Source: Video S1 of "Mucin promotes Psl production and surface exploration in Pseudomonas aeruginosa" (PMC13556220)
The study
The authors expose the bacterium P. aeruginosa to mucin, the main structural glycoprotein of mucus, and examine early surface behaviour and the exopolysaccharide Psl. The mucin is commercial porcine gastric mucin, used as a model of structurally altered mucus.

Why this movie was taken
To follow single surface-associated cells with and without mucin. Both panels show wild-type strain PAO1 in uncoated channel slides: left, Volger-B minimal medium alone (VBMM); right, the same medium with 0.5% (w/v) mucin (MUC). Widefield time-lapse at 60x, one image every 2.5 min for 1 h; no clock is printed. Cells were tracked with TrackMate in FIJI. Colours are not a fluorescent marker: they code distance travelled, from blue (0 µm) to red (more than 10 µm), as on the bar at right. Thin lines attached to cells appear to be their tracks, though the caption does not say so. Psl is not stained here. Scale bars 10 µm.

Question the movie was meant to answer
How do individual cells move on the surface over the hour, and does this differ between the two media?

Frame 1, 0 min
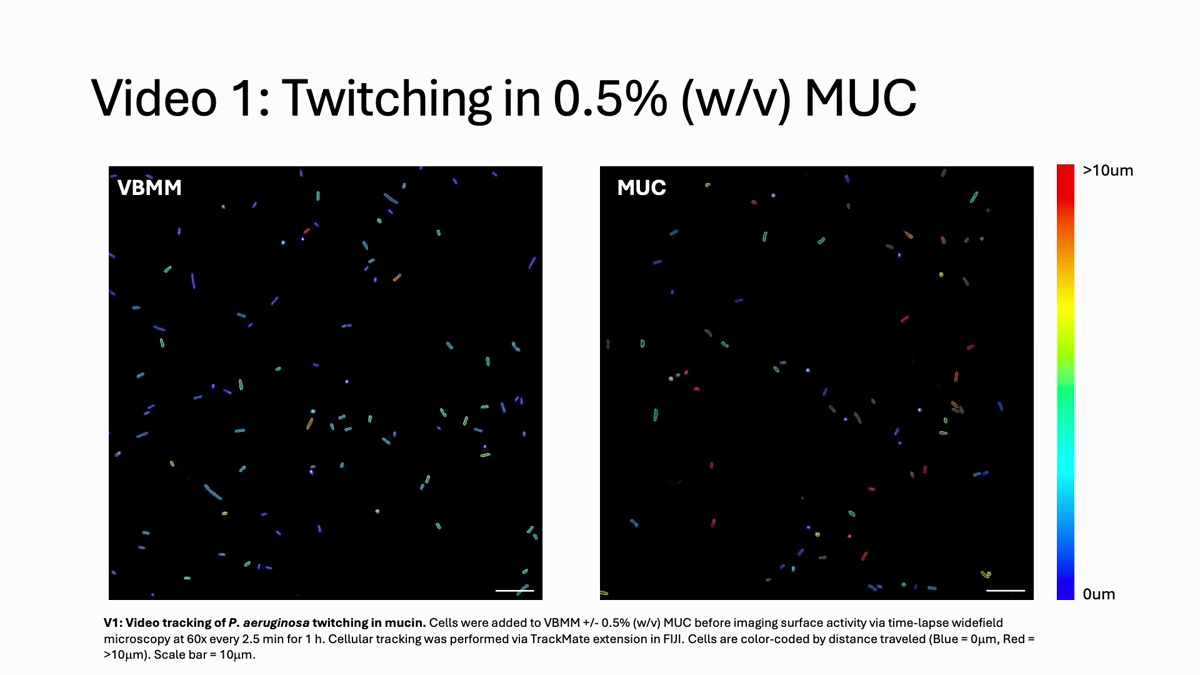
Single *P. aeruginosa* cells have settled on the slide surface in both media, sparse enough that most can be followed individually. Each rod carries one polar flagellum for swimming and type IV pili for twitching: PilB-driven assembly extends a pilus, its tip sticks, and PilT-driven retraction drags the cell forward. From other work, adhesion must be balanced, since a pilus needs grip but a body glued down, for example by Psl, hardly advances. Mucin could shift that balance by coating the surface, binding pili or flagella, or changing surface signalling; the movie tests the resulting motion, not which mechanism acts.

Most cells lie flat as rods, while roughly a quarter to a third are compact spots, probably cells standing or tilted on one pole, a posture known in this species. No movement can be seen yet, but cells already carry distance values, so the code must summarise each whole track rather than travel so far. Read that way, most VBMM cells belong to low- or middle-distance tracks, whereas the mucin population is mixed: low-distance cells, which either stay still or stay only briefly, sit among others that exceed 10 µm. About ten mucin cells have no code and were probably seen too briefly to track or failed a filter. Distance alone cannot separate pilus-driven crawling from flagellar motion or passive drift.

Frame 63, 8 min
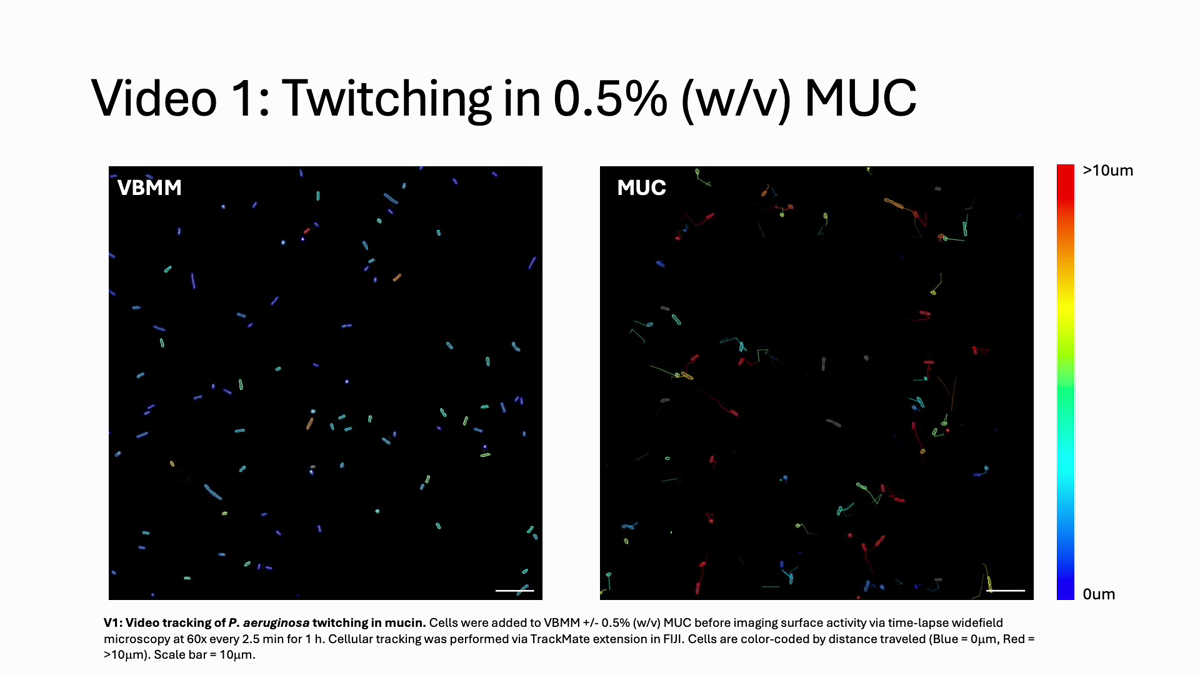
Mucin-exposed cells are now crawling over the surface. About half of their image-to-image displacements exceed 1 µm, and individual rods leave persistent tracks, some straight and others kinked. One rod advances roughly 12 µm stepwise; six images at 2.5 min each make that 15 min, so it averages about 0.8 µm/min. Neighbours head in different directions, which argues against bulk flow. This fits pilus extension, grip and retraction, with kinks where the pulling pilus changes, although pili are not visible. Mucin probably loosens the body's hold while leaving pili enough traction.

Attachment in mucin is also temporary. Several low-distance cells in the middle, rods as well as compact and probably upright ones, vanish within a few images, and some tracks outlast their cells, suggesting detachment or lost tracking. Low distance here can therefore mean a short stay, and most uncoded cells are brief visitors whose place is empty in the next image.

The VBMM panel shows a single unchanging image throughout this interval, so it reports nothing about adhesion or motility in that medium.

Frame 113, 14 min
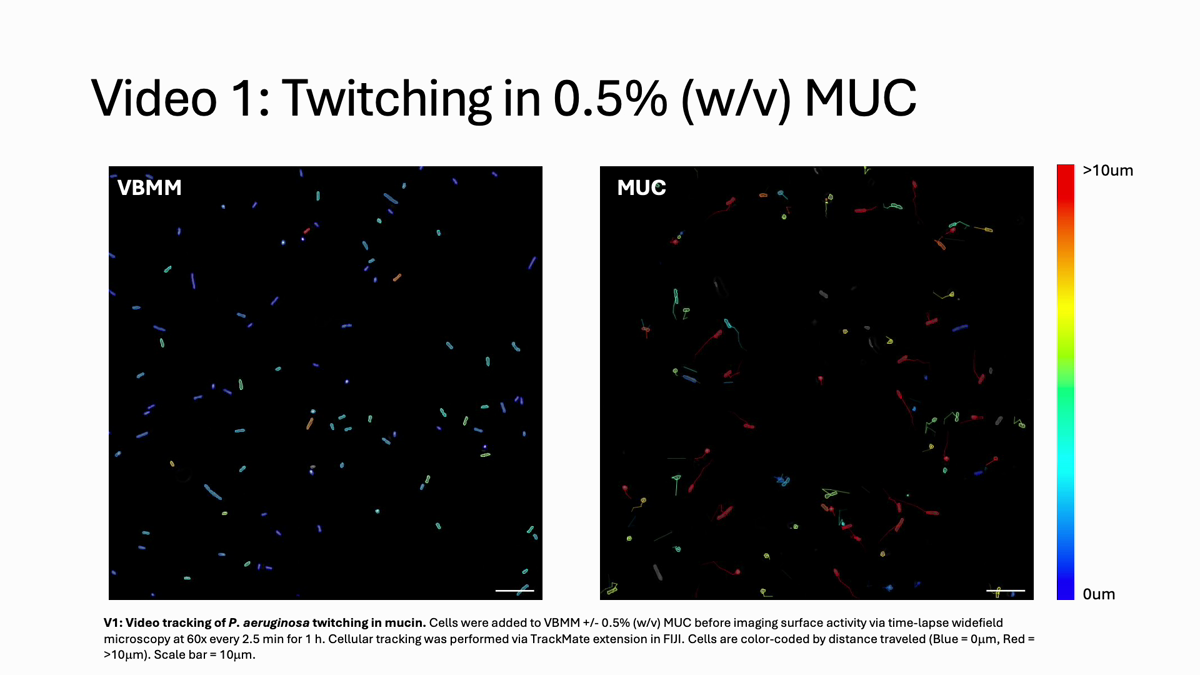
The mucin-exposed cells are both crawling and exchanging with the fluid, so the surface population is turning over. One long-distance rod at left-centre advances about 5 µm over 10 min, then nearly stops, and its tail shortens. Tails therefore show recent motion, and crawling is intermittent, as expected if pili pull, slip and re-grip. Another rod moves forward, then disappears, probably detaching. Meanwhile new cells land in the formerly empty middle, many as compact, probably pole-attached spots; one vanishes by the next image, while others stay, including one coded for more than 10 µm. A low-distance cell in the lower middle instead scribbles around one point, consistent with tethering by one end. Mucin thus seems to permit weak, reversible attachment, though reduced adhesion and altered pilus activity remain indistinguishable.

The VBMM panel is still held on its first image, so these five image changes (12.5 min) offer no comparison yet.

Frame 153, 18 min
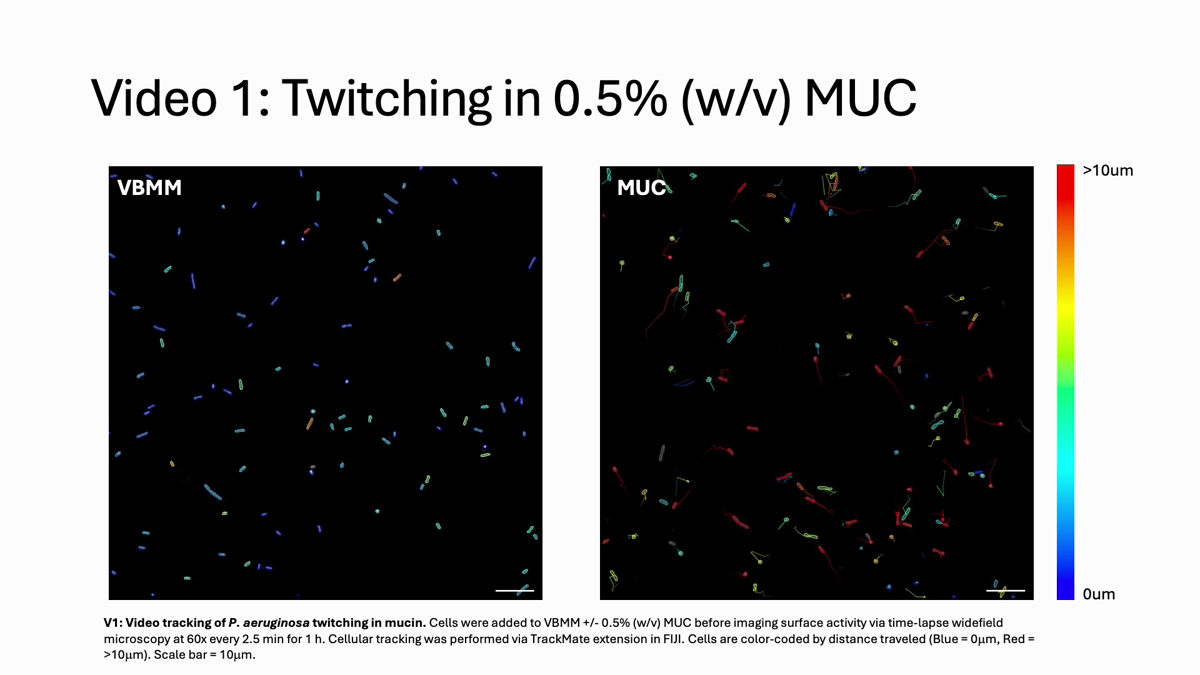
Mucin-exposed cells keep crawling, and some apparently upright cells travel too, though most compact cells stay near one place. A compact cell in the centre, probably standing on one pole, moves about 5 µm with a tail behind it. This extends my earlier reading, in which compact cells were mainly brief or fixed visitors. In other work, type IV pili let upright *P. aeruginosa* walk (PMC8291582), which fits, though pili are not visible. A left-hand rod runs roughly 14 µm, ending beside a slower neighbour; over four image changes (10 min) that is about 1.4 µm/min, one of the faster runs here. Another long-distance rod barely moves, so pausing persists.

Exchange continues too. A low-distance rod at the left becomes compact, then vanishes leaving its track, probably tipping up before release, while new cells land nearby and in the middle. Where the tethered cell had scribbled, it now shifts aside and a long-distance rod appears end to end with it before a single elongated rod remains visible. That arrangement suggests division, but a new arrival or a reassigned track could look the same.

The VBMM panel is still a held image.

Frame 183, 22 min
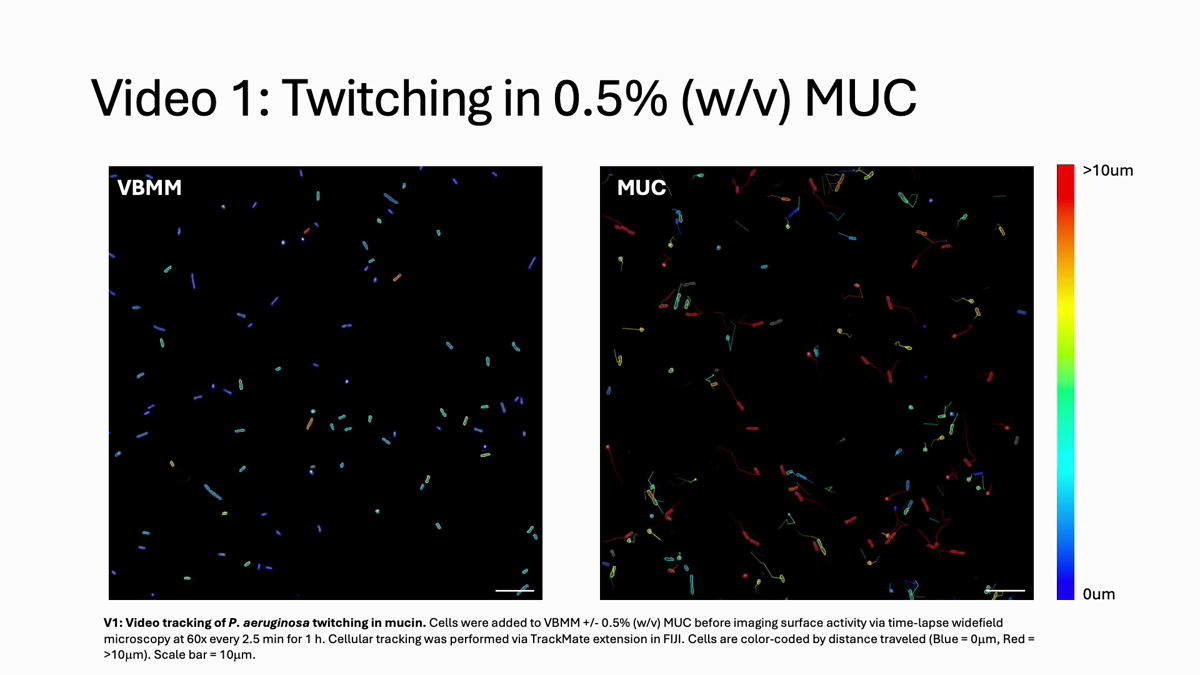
Mucin-exposed cells keep twitching independently, and their bodies switch between lying flat and, probably, standing on one pole. Two neighbouring rods at the upper left part company. One slides about 5 µm away, while the other sets off in the opposite direction for about 2 µm before its track ends near a third rod, which then continues on the same side. Opposed motion at close quarters again argues for self-propulsion over flow. A rod nearby advances about 8 µm along a nearly straight path over three image changes, roughly 1.1 µm/min. Another lower down covers a similar distance, then slows sharply, as if its pili slip or its body grips harder.

Between the diverging pair, a mid-distance rod slides forward, then turns compact and shifts back, probably tipping up on its trailing pole. In the lower middle, a similar cell becomes compact, then vanishes leaving its track: a second case fitting tip-up before release. The upright traveller has nearly stalled, while new cells settle at the lower left.

The VBMM panel remains a held image.

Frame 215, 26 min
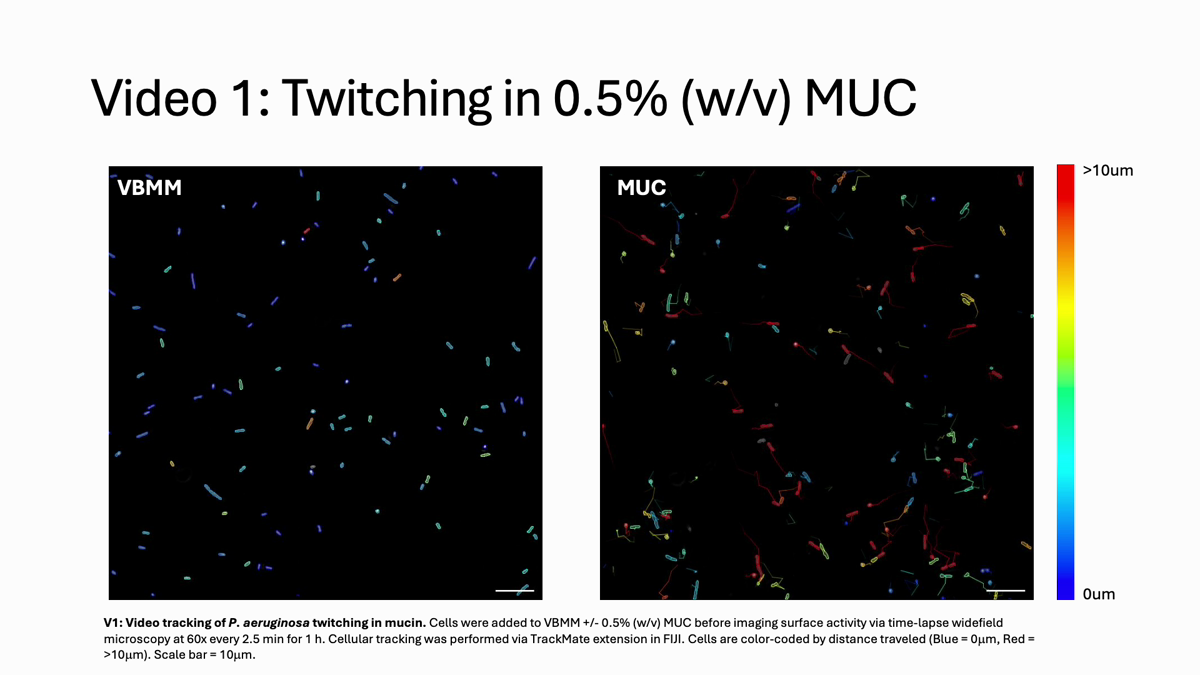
Mucin-exposed cells keep crawling in fits and starts, and stalled cells can start again. The compact, probably upright traveller near the centre, which had nearly stopped, moves about 4 µm and stays compact, so its pause was reversible. A mid-distance rod at the left edge starts slowly, then speeds up, covering about 9 µm in three image changes (7.5 min). That fits pili finding a better grip or the body coming loose, though neither is visible.

In the lower middle, one long-distance rod advances roughly 10 µm and ends beside two others, while a nearby rod heads the opposite way. Such meetings could lead to clustering, but no lasting group is established here.

Surface exchange continues. The upright traveller's low-distance neighbour vanishes and leaves its track, two uncoded cells disappear within one image change and others land, which supports the brief-visitor reading.

The VBMM panel remains a held image, so its stillness is not evidence of firm adhesion.

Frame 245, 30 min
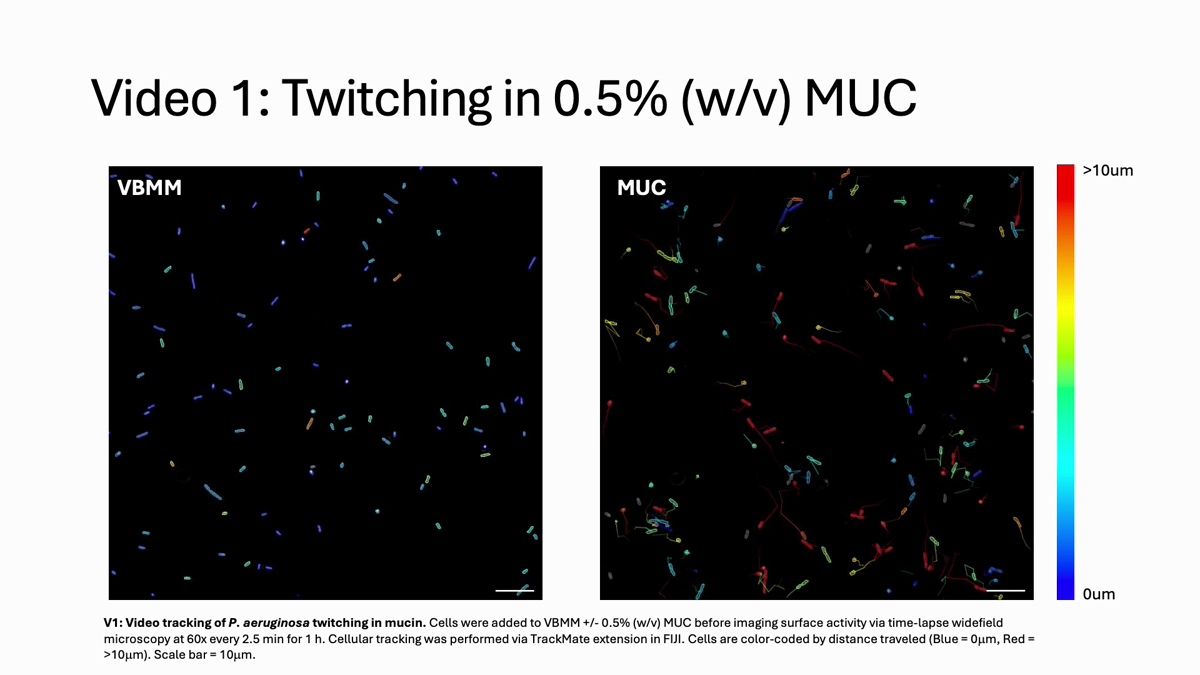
Mucin-exposed cells meet and then part, so contact between cells is not yet leading to clustering. The rods that gathered in the lower middle have separated: two leave in diverging directions from a shared point, each going several micrometres. Above them, a long-distance rod passes close to a slow neighbour and continues, covering about 8 µm in three image changes. Left of centre, another reaches a low-distance cell, swings through a large angle and moves off. Cell-cell adhesion in these contacts is thus weaker than the pull on the cells, probably from pili, though matrix is not stained here. By the last mucin image the field holds about 115 cells, up from about 65, yet they have no more close neighbours than randomly scattered cells would.

Compact, probably upright cells also walk independently. One moves about 5 µm rightward in shrinking steps while another moves about 3 µm leftward, which argues against drift. Uncoded cells still come and go, consistent with brief attachment.

The VBMM panel is still a held image.

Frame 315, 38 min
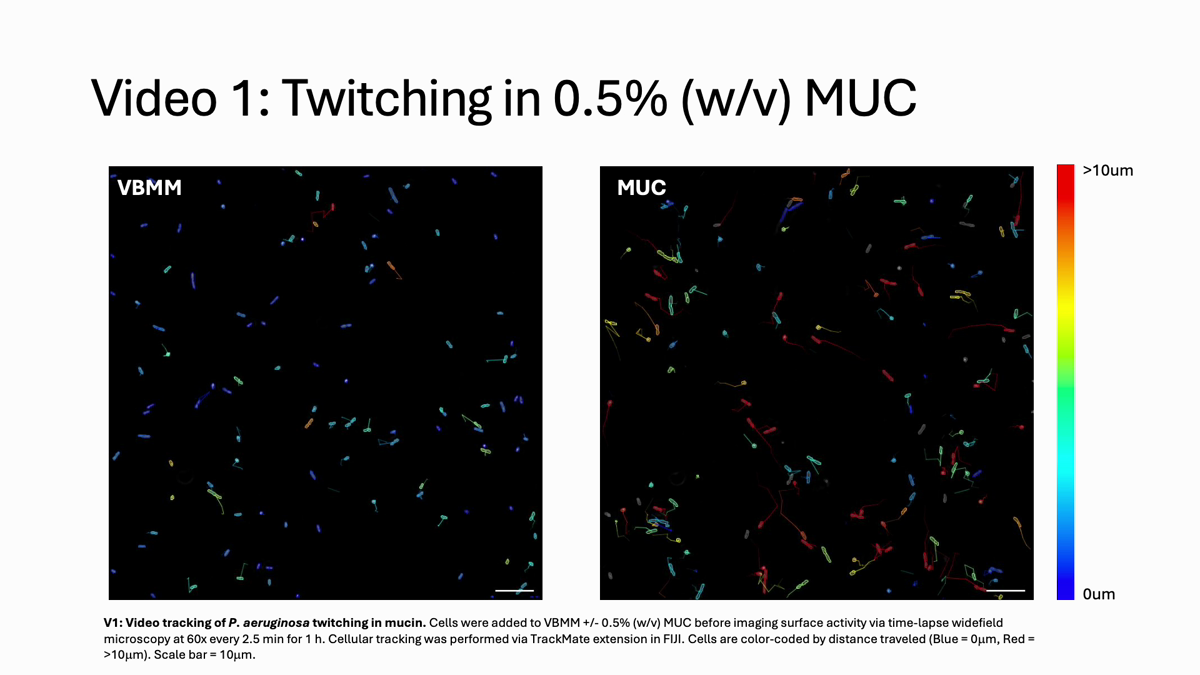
VBMM cells now move too, but most move little at first. Over the first 15 min of their hour only about 9% of image-to-image displacements exceed 1 µm, against about half at the same stage in mucin. A long-distance cell near the top becomes compact, probably tipping onto one pole, and travels about 10 µm along a kinked path. This fits pilus-driven walking, though pili are not visible. It passes a small neighbour that was already there and stays; that neighbour's distance code changes as the traveller leaves, so the tracker has probably started a new track on the same cell rather than recorded an arrival or a birth. A nearby rod pivots, then advances roughly 4 µm. Short tails become common only in the last images, while the long-distance rod near the centre remains still. Attachment is also reversible here: one mid-distance cell moves briefly, then vanishes, leaving its track.

The mucin panel is now frozen after its 25 images, so its stillness says nothing about the cells. The conditions play in succession and must be compared by image number, which is how motion in VBMM proves sparser.

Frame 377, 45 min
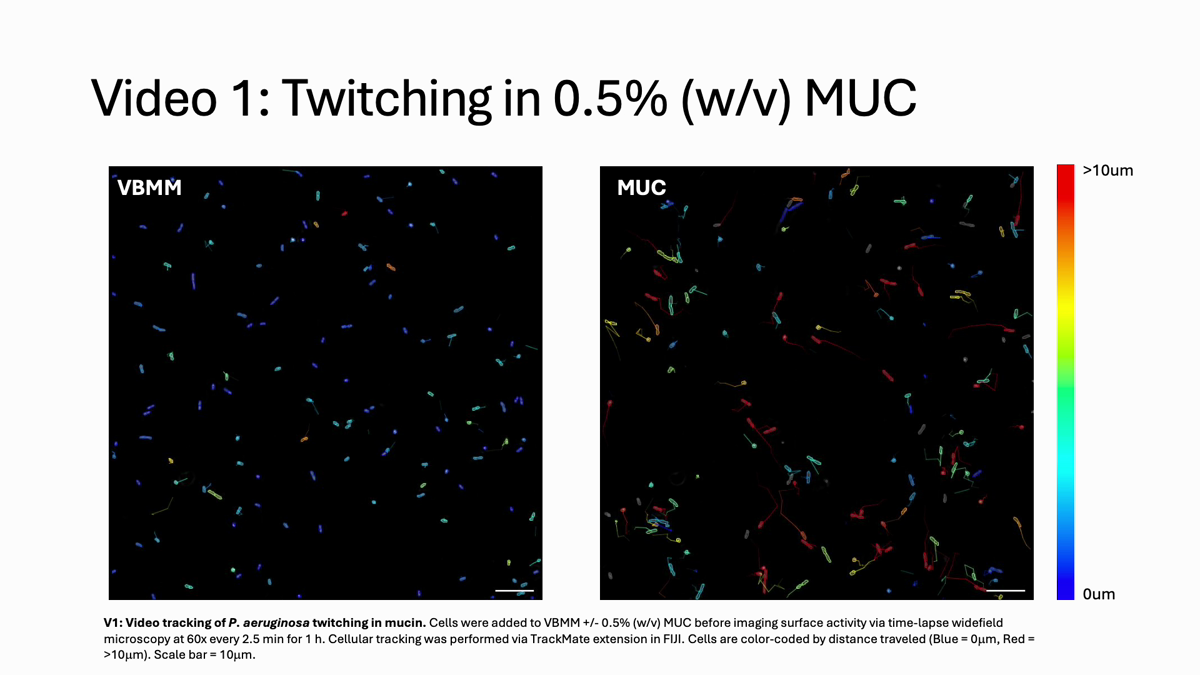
VBMM cells are moving in brief bursts followed by long holds, so most gain little distance. The long-distance cell near the top takes one more short step, then stays put for about five image changes (roughly 12 min at 2.5 min each) while its tail fades. It still switches between compact and rod-like outlines, which fits a cell anchored by one pole and tilting, with its pili probably slipping or inactive. The long-distance rod near the centre finally pivots, advances about 4 µm, then stops. A mid-distance cell left of centre does much the same.

Attachment remains reversible: a mid-distance cell at the lower left crawls about 6 µm along a kinked path, then vanishes, leaving its track. New cells appear, notably near the upper right. A long rod near the top swings round and gives way to shorter cells; division is possible, but so is exchange.

These cells can therefore pull themselves along without mucin, but sustained runs look rarer: about one displacement in ten exceeds 1 µm, against about half in mucin. Stronger body adhesion or less pilus activity could explain that. The mucin panel is still held.

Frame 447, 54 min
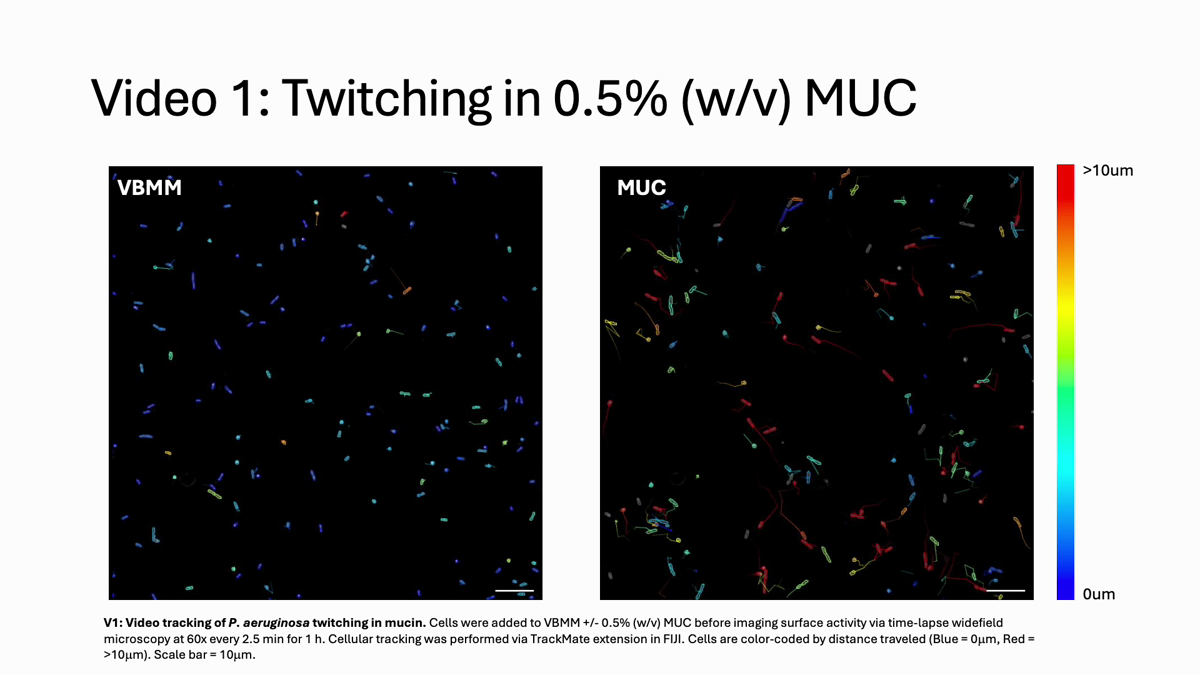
VBMM cells can cover several micrometres in one step, but they rarely keep going. A long-distance rod near the centre slides about 5 µm between two images, then holds for the rest of the interval as its tail fades. Another at the upper right waits, moves about 5 µm in one step and 2 µm in the next, then nearly stops. A newly landed mid-distance rod above the centre advances about 6 µm over two steps, turns compact and stays put, probably tipped up on one pole with its pili no longer pulling productively.

Only about 7% of displacements here exceed 1 µm, yet those that do are about the same size as in mucin (medians near 1.7 and 1.8 µm per 2.5 min). So the media differ in how often cells move and how long they continue, more than in step size. Stronger re-anchoring or less frequent pilus activity could each do that; pulling force is not measured.

Most low-distance cells stay in place. Toward the upper right a long, stationary rod is replaced by two short cells in line, which then shift apart, as expected for division. The mucin panel remains held.

